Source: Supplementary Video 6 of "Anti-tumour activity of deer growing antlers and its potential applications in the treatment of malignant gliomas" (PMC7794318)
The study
The authors prepare a water extract of growing red deer antler and test what it does to cultured human glioblastoma cells and to non-cancerous human cells, using viability, colony, migration, cell cycle and cell death assays.

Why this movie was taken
It is one of six films of the scratch assay. Cells were grown to one day past confluence, scratched with a pipette tip, washed, and filmed in low-serum (0.5%) medium. The assay used T98G glioblastoma cells and HACAT keratinocytes, each as control, with antler-tip extract (1 mg/mL) or with EGF (10 ng/mL). The file has no label; cell appearance suggests T98G, but this is not certain, and the treatment is unknown. Single panel, transmitted light, no fluorescent marker; grey level is not a reporter. The methods give a 10x objective, one image every 30 min for 15 h, and 2.07 µm per pixel (field about 1.06 mm). No clock or scale bar is visible.

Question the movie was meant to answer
Do the cells at the edges of the scratch move, how, and how does the gap area change over time?

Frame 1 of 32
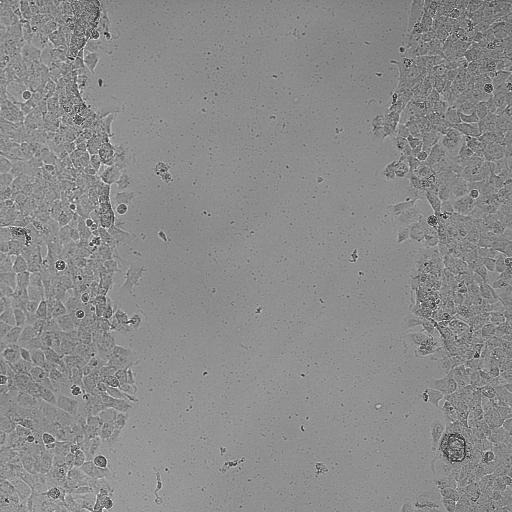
Two confluent sheets of human cells, possibly T98G glioblastoma, face each other across a strip that a pipette tip has cleared, leaving a gap of about 0.6 mm. Inside each sheet, neighbours press against one another on all sides, and in many cell types such crowding restrains protrusion. Scraping gives the margin cells a free edge. In other scratched cultures, these cells polarise toward the open space, push out actin-driven lamellipodia, grip the substrate through integrins and pull forward with myosin. Low serum limits proliferation, so closure here should depend mainly on migration, though it does not abolish division. The film tests whether the margins advance, and whether they do so as a sheet or as single cells; the treatment is unknown.

At this moment the wound is fresh and almost empty, holding only debris and a few cell remnants. The margins are ragged, with dark, granular stretches where the tip probably crushed or folded the sheet. Some border cells already extend thin, fan-like or pointed processes into the gap, which could be early spreading or cells left stretched by the scrape. Scattered round cells on the sheets may be dividing, dying or loosely attached; one frame cannot separate these.

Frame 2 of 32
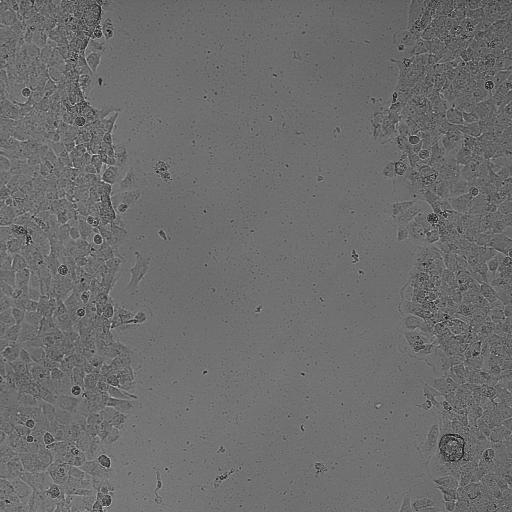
Cells at both margins are spreading into the space, the first step of migration. On the right, beside the granular, damaged stretch, border cells have pushed out a broad, thin veil about 20 µm beyond their earlier edge. Just below it, a granular cell has flattened and fanned out. Across the gap, a detached-looking cell has lengthened and shifted slightly forward, and its neighbours have widened their fans. This growth favours active protrusion over passive stretching for at least some of the processes seen earlier.

Such speed, about 20 µm within one 30-min interval, fits lamellipodia, probably driven by Rac and Arp2/3-dependent actin assembly once contact is lost on one side. Release from compression could add to it. The cell bodies and the rows behind have hardly moved, so the gap is only marginally narrower. The protrusions are uneven from cell to cell, but it is too early to tell sheet from single-cell migration.

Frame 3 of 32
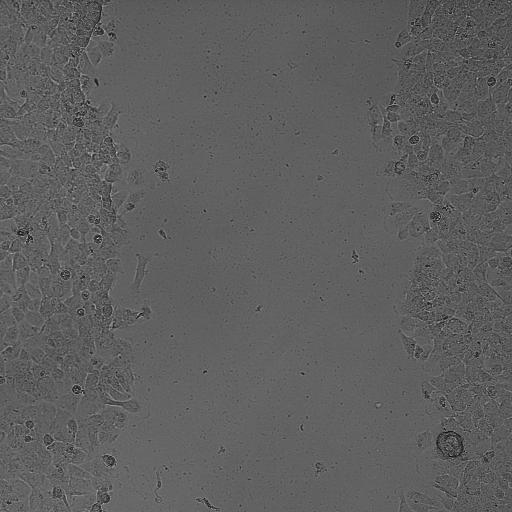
Margin cells are starting to move their bodies as well as their protrusions. On the left margin, a cell whose dense body sat just inside its fan has carried that body about 15 µm toward the gap. Lower down, a cell with a pointed process has broadened into a wide, thin fan. On the right, one border cell has stretched along the wound edge, and a new veil has spread from the sheet above the granular stretch. This pattern fits a cycle in which lamellipodia attach, then actomyosin contraction draws the body forward, though adhesions and myosin are not visible here.

Protrusion is also reversible: the granular cell that had fanned out has narrowed into a spindle with a pointed front, pulling in its lower veil. It is probably refining its polarity, though a failed attachment would look similar. The rows behind have hardly moved, so the gap narrows only slightly, and neighbours still act unevenly. The large round body beside the lower right margin has shifted slightly, perhaps carried by cells beneath it.

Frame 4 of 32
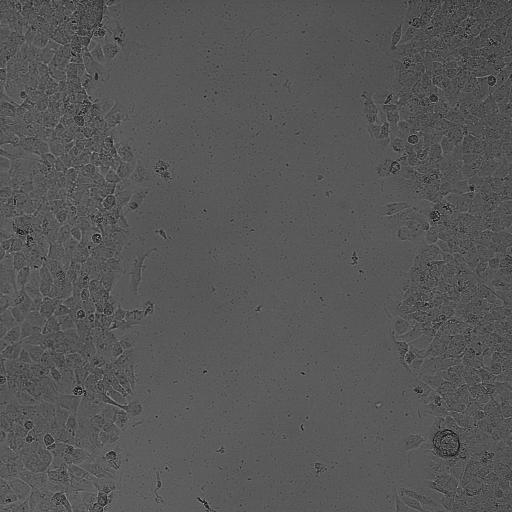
The margins now advance with cell bodies as well as veils, most clearly along the lower right border. There, the pair of cells at the edge and the granular bodies below them have moved roughly 12–18 µm into the gap, while debris on the bare substrate stayed put, so this is not stage drift. Between them the sheet has spread forward, and a thin, smooth edge now links these cells. It is probably a continuous lamella; a contractile actin cable could look similar, but actin is not visible here.

This supports advance with neighbours still in contact, although a small cell beside the large round body has lengthened and moved about 15 µm toward the gap with little visible attachment. The round body followed by about 8 µm, consistent with being carried.

On the left, the fan-bearing cell continues to bring its body forward, whereas the detached-looking cell mainly extends its front. Most of the wound remains open.

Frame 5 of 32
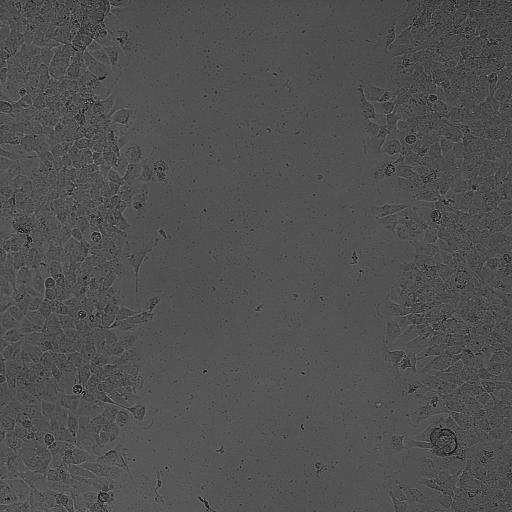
The migration is speeding up at both margins, and the cells advance mostly as loosely connected groups. On the left, several border cells have carried their rounded bodies about 10–15 µm out, and one has spread up to the granular clump in the gap. Lower down, elongated cells trail a leader that advanced about 12 µm.

On the lower right, the smooth edge has bulged outward by about 20 µm, which favours lamellae over a tightening actin cable. The small cell near the large round body has moved about 30 µm ahead, and a tapered, stretched process now lies between them.

The detached-looking cell has become forked, with a long front and a thin tail. Its body moved largely along the wound, so individual cells are not strictly steered across it. The tail is probably a rear adhesion that has not yet released.

Deep in the left sheet, rounded, smooth cells have appeared side by side; they could be dividing, but chromosomes are not visible. The gap remains about 0.5 mm wide.

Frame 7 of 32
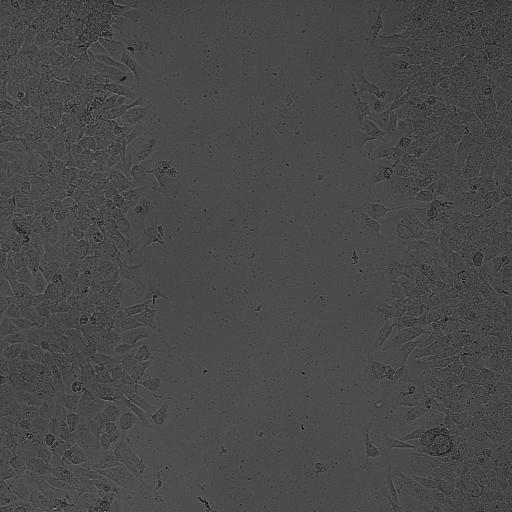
Both margins now advance faster and more loosely, with many border cells lengthening into spindles pointing into the gap. At the lower left, the leader has moved about 45 µm in an hour, and at the lower right the granular pair has moved about 35–40 µm. Spindles with gaps between them have replaced the smooth lamella beside that pair, so contacts there are probably weak. The gap is now roughly 0.45 mm wide.

The forked cell has withdrawn its long tail and compacted toward its front. This supports a rear adhesion releasing, with myosin contraction probably pulling in the rear.

The small cell near the large round body has moved about 50 µm farther and is clearly free. The "stretched process" behind it now looks more like spindle cells emerging from or under the body, whose outline has become granular. The body may therefore be a multicellular clump that is spreading out, rather than one passively carried cell.

The rounded pair deep in the left sheet is no longer distinct, consistent with respreading after division but not proof of it.

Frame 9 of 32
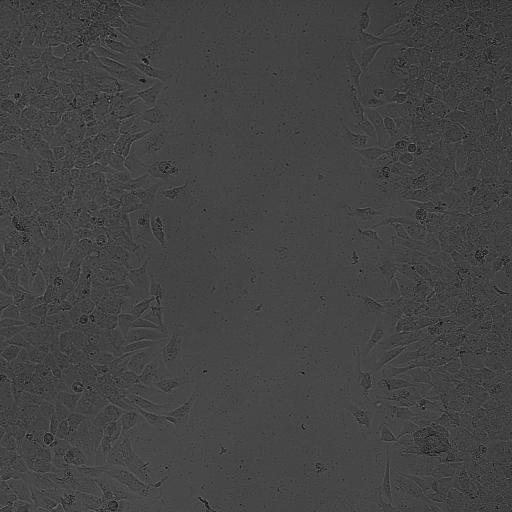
The border cells keep advancing at roughly the same pace as in the previous hour, as trains of elongated cells with a few looser individuals, and the gap is now about 0.4 mm wide. At the lower left, the leader moved another 45 µm or so and opened a broad front, while spindle cells followed so closely that they touch its rear. Elongation now extends behind the border at both margins, probably because departing neighbours free space, though pulling through contacts could contribute.

Contacts do break: in the granular pair, one cell moved forward and extended a thin process, while its apparent partner lagged. The small free cell travelled about 60 µm, mostly along the wound, and the forked cell advanced little, so open space biases direction without fixing it.

A cell moved out beside the granular clump on the left, which stayed put. On the right, the large round body is flatter and less sharply outlined, with a triangular cell tethered in front, which strengthens the spreading-clump reading.

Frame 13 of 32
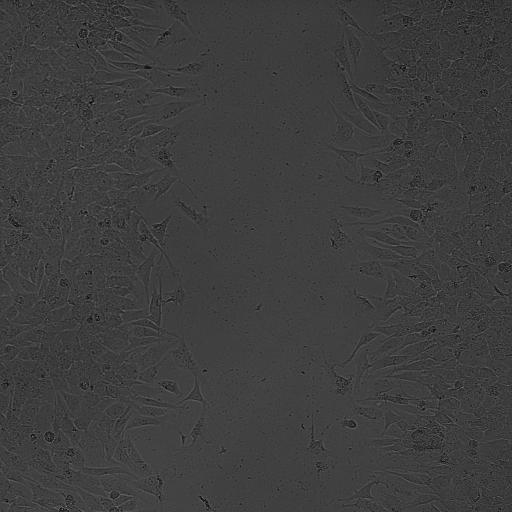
Both margins keep closing the wound, which is now roughly 0.3 mm wide, but the cells in front increasingly lose contact with those behind. The upper left border has advanced most, about 80 µm in two hours, as parallel spindles aimed into the gap; followers probably fill the space that departing neighbours leave.

In front of the flattening clump, the small free cell turned into the gap and then back along it, ending about 100 µm away. For a time its tail was joined to the tethered triangular cell, which stretched into a spindle. The link then broke. The stretched cell drew up into a compact oval, probably by recoil as tension was released, though rounding for division is possible. Tension at such contacts is only inferred.

Leading is temporary: the lower left leader gained only about 30–40 µm, partly turning along the wound, and a follower drew level. The front cell of the granular pair advanced about 45 µm in the first hour, then stalled with branched protrusions, perhaps competing for its polarity.

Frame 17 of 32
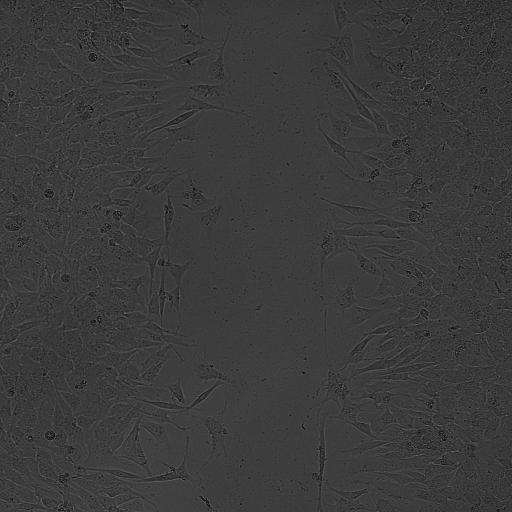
Closure continues, with the gap now roughly 0.23 mm wide, and border cells leave in bursts rather than as a sheet. At the mid-left margin, the detached front cell jumped about 55 µm in the first half hour, trailing a long tail. It withdrew the tail about an hour later, with little further net advance. The granular clump behind it, still for hours, now moves as a cell: a thin process extends ahead, the granules creep forward on a spindle body, and the whole then jumps about 55 µm in the last half hour. It is either a cell that revived or debris carried by the cell that had spread up to it. This stick-slip rhythm suggests that rear adhesion release limits speed.

Several cells now elongate along the wound. On the right, the small free cell has become a spindle nearly 200 µm long, and a granular cell has sent a thin process along almost the same line. A groove or matrix track left by the tip may guide them, though neither is visible.

The compact oval cell respread as a single spindle, favouring recoil over division. In the upper right sheet, by contrast, a rounded cell was replaced by two smaller ones, probably a division.

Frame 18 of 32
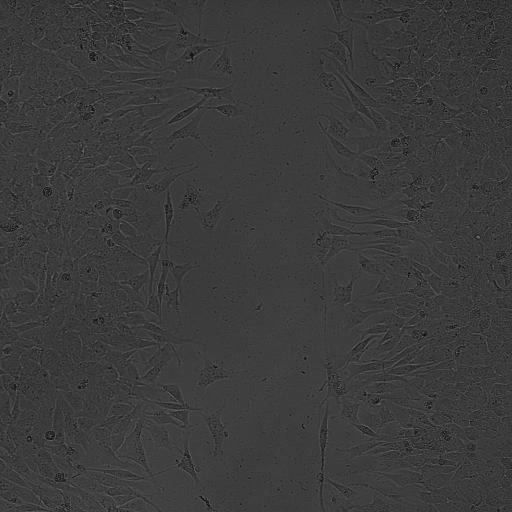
The left margin makes most of this half hour's progress, through cell bodies catching up with fronts already in place. In its upper part, a spindle had sent a long process into the gap; its body has now moved roughly 55 µm along it, while the tip hardly advanced. The spindle behind followed by about 30 µm. This suggests that protrusion and body movement are separate steps, the second probably driven by myosin contraction.

Elsewhere, cells mainly reshape. At the lower left, a slender spindle aimed into the gap is no longer extended there, probably having withdrawn toward its neighbours. The branched cell below it has shortened its upper arm, thinned its trailing process and extended toward the wound's long axis, consistent with competing fronts.

On the right, the granular cell has narrowed without advancing. Its thin process and the long spindle keep their shared line, so guidance along the scratch remains plausible. The gap is still about 0.22 mm wide.

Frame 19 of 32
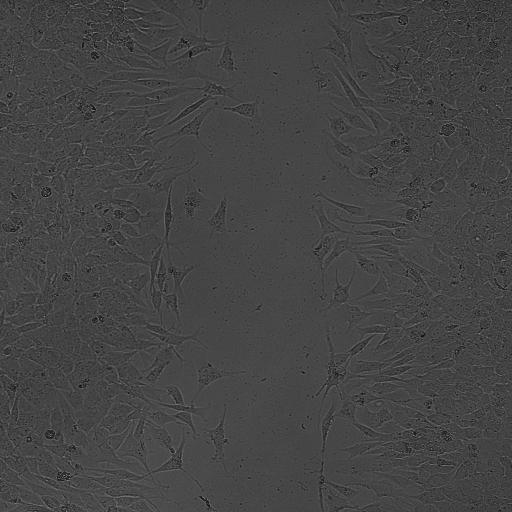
On the right border, the granular cell loses most of the thin process it had extended along the wound. What reached about 125 µm toward the cells ahead is now a thicker process of about 55 µm, still rooted in that cell. Withdrawal of its own probe explains this most simply, though a weak contact with the cells ahead may also have broken; their nearest edge carries at most a short process. The cell has put out several prongs on its other side and moved its body about 15 µm along the wound, perhaps repolarising. The long spindle has tilted off their shared line, weakening the case for a guiding track.

On the upper left, the leading cell moved about 30 µm and broadened its front, with neighbours following. Lower down, a cell body has advanced into what was only a thin process, now forked at its tip, again fitting protrusion first and body transport second. The free mid-left cells mainly narrowed. Closure is slow, with the gap near 0.21 mm. Newly rounded cells within the right sheet could be entering mitosis or dying.

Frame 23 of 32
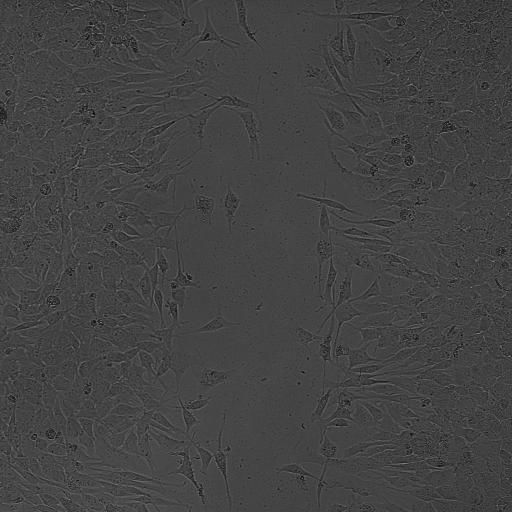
Single cells now do much of the closing, but many spend their movement travelling along the wound rather than across it. At the mid-left margin, a spindle carried its body about 125 µm along the wound and only slightly into it, drawing out a process more than 100 µm long behind. Lower on the left, a former leader has pulled clear, carrying its body about 75 µm into the gap, mostly in the first hour. It then slowed as its tail stretched, again suggesting that rear adhesion limits speed. The nearby granular cell withdrew its long front process, extended it again and barely moved.

The upper left leader turned along the wound while its follower caught up behind it. Lower on the right, the long spindle shortened from one end into a compact cell about 50–60 µm along the wound, probably by tail release and contraction.

The right border's "granular cell" is better read as several overlapping cells: one emerged into the gap and a spindle separated along the margin, though division could contribute. Another cell emerged farther down. The gap averages roughly 0.17 mm, but leading cells are as close as about 0.12 mm. No stable contact across it is visible yet.

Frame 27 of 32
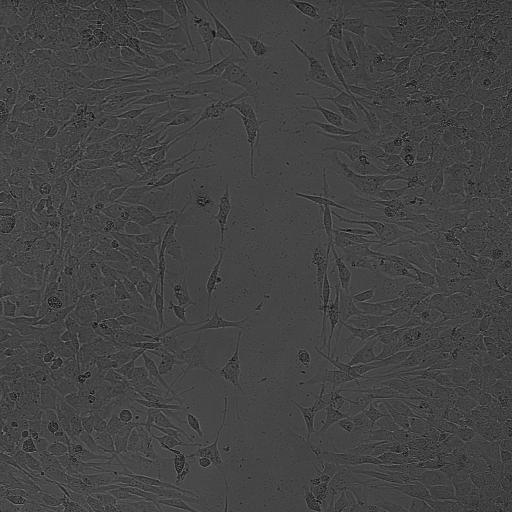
Crossing the wound depends on keeping a direction as well as moving: the cell that emerged lower on the right broke free, moved about 40 µm into the gap, stretched into a spindle, then turned back and rounded up, with almost no net progress across. Its polarity probably became unstable once free of neighbours, though the final rounding could precede division or death.

The mid-left granular cell did better. It shed its long trailing process, advanced about 60 µm, then elongated along the wound, nearly end to end with the free cell ahead.

In the upper wound, right-hand cells that had lain along the margin now point across it, and opposing fronts are only about 50 µm apart, without stable contact. The gap averages roughly 0.14 mm.

Cells in the left sheet are dividing despite low serum. Three rounded up and each gave way within 30 min to two adjacent smaller cells; at least one showed a bar-like chromosome plate first. A fourth is still round. A once-spread granular cell in the gap has shrunk to a compact, stationary body and is probably dying.

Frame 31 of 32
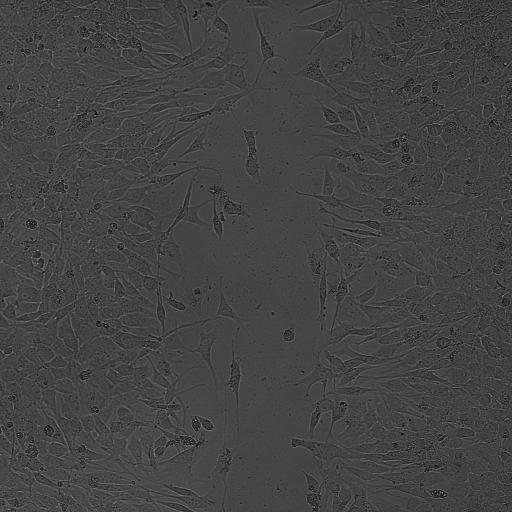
Free cells still move quickly, but little of that movement closes the wound. The mid-left granular cell, after moving into the gap, reversed and travelled about 115 µm back along the wound. It first shared a thin process with the free cell ahead and ended beside it, so that contact may have guided it. The upper left leader and its follower stayed joined to the cells behind until the last half hour. The link then broke and the pair moved off end to end, long processes drawn in, having gained about 60 µm along the wound, mostly in that half hour, and almost nothing across it.

The lower left branched cell stays nearly in place, its long tail still anchored, which again suggests rear adhesion limits speed. The rounded right-hand cell shifted about 55 µm without respreading or dividing, so it may be weakly attached. The granular body called stationary has also moved, probably pulled by cells now touching it.

Two more cells divided on the left, one at the lower margin after showing a chromosome plate. In the gap beside it, a spindle rounded up but stayed one compact cell for about 1.5 h, and a second round cell respread without dividing and moved up against it.

Opposing fronts average roughly 0.13–0.14 mm apart. In the upper wound, a thin process briefly came near the opposing cell at 14.5 h, with no clear bridge. Bare substrate behind the mid-left cells makes the uncovered area larger than this suggests.

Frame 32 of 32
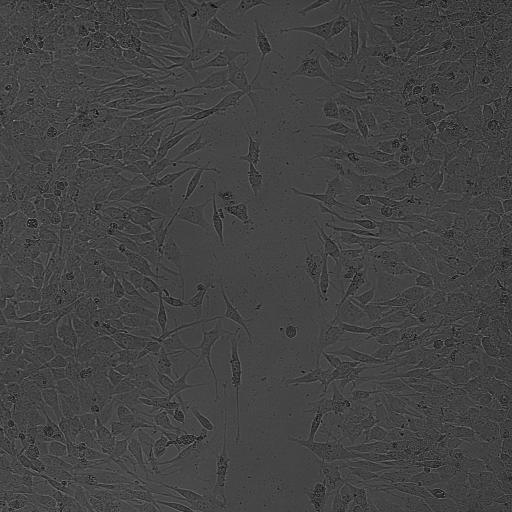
The final half hour closes almost none of the wound: fronts remain about 0.13 mm apart on average and no clear bridge has formed. The branched cell at the lower left shows why. Its front has lengthened by roughly 40 µm and its body has moved about 15 µm, but its long tail remains anchored, so rear release probably still limits it.

The two compact cells farther down have separated from about 20 to 50 µm: the rounded one drew back toward the sheet and its neighbour lengthened into a spindle. They had met within the previous hour, so they are cells parting after a collision, not daughters. In other cells, such withdrawal after contact is called contact inhibition of locomotion (PMC4761371), but one encounter cannot show it. In the lower right sheet, a round cell did divide. The rounded cell in the gap is smoother but has neither spread nor divided, so its fate stays open.

Overall, fast early loosening gave way to slower movement of single cells, much of it along the wound. Such mesenchymal migration suits glioblastoma better than keratinocytes, which usually advance as sheets, but does not prove the cell line. Without a labelled control, the treatment's effect cannot be judged.

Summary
Two confluent sheets of human cells turned their free borders into migrating fronts, narrowing the wound between leading cells from about 0.55 mm to about 0.13 mm in 15.5 h without clearly bridging it. Border cells protruded within 30 min, then bodies followed (1–2 h), probably through actin-driven extension, adhesion and myosin contraction, none of which is directly visible. From 3 to 6 h, cells behind the border also lengthened into spindles pointing across the wound, probably using space left by departing neighbours, while contacts at the front broke. The gap was near 0.3 mm at 6 h and 0.17 mm at 11 h, so closure slowed from roughly 40 to 22, then 9 µm/h. Later, single cells still moved quickly but often turned along the wound, reversed or stalled on anchored tails. At least six cells divided between 11.5 and 15.5 h, some with a visible chromosome plate, but nearly all lay within the sheets and closure was already slow, so it came mainly from migration and elongation.

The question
The movie answers the question partly. It clearly shows that edge cells move: veils and fans appear first (frames 2–3), then loosely connected groups advance (frames 4–9), and contacts increasingly break and single cells lead (frames 13–32). Between leading cells, the gap narrows by about three quarters, mostly by frame 13, with little change after frame 27. Uncovered area falls less, by about 60%, because bare substrate remains behind free cells (frame 32). Three companion films show dense sheets with smooth, unbroken fronts, and two show the same loosening as here; this grouping strongly favours T98G over HACAT. Uncovered area falls only about 40–50% in those two, so this film closes fastest of the three. That would fit EGF, which raised T98G motility in another study (PMC7279139), but treatments are unlabelled and each is a single field, so no effect of extract or EGF can be claimed.

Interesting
1. Free cells lost direction across the wound while still moving: one returned about 115 µm along it to join another free cell (13–15 h). Contact with followers may stabilise polarity; alternatively, a scratch groove, a process shared with a neighbour or approaching cells may redirect them. The turning is clear, its cause uncertain. Track cells to compare speed with persistence, and repeat with barrier-made gaps that leave no groove.

2. Long tails often held cells back, and some bodies jumped or shortened after release (6–11 h). Fibroblasts elsewhere also retract a narrow rear abruptly (PMC10881163). Rear adhesion turnover may limit speed; confidence is moderate, since adhesions are unseen and some tails may be links to neighbours. Image labelled paxillin and membranes, cut tails by laser, or inhibit calpain or ROCK.

3. The large round body beside the right margin flattened over 6 h, with spindle cells around it. It may be a multicellular clump dispersing into the wound; confidence is moderate, because those cells could have come from beneath it. Nuclear labelling with confocal time-lapse, or seeding labelled spheroids on an unlabelled sheet, would tell.

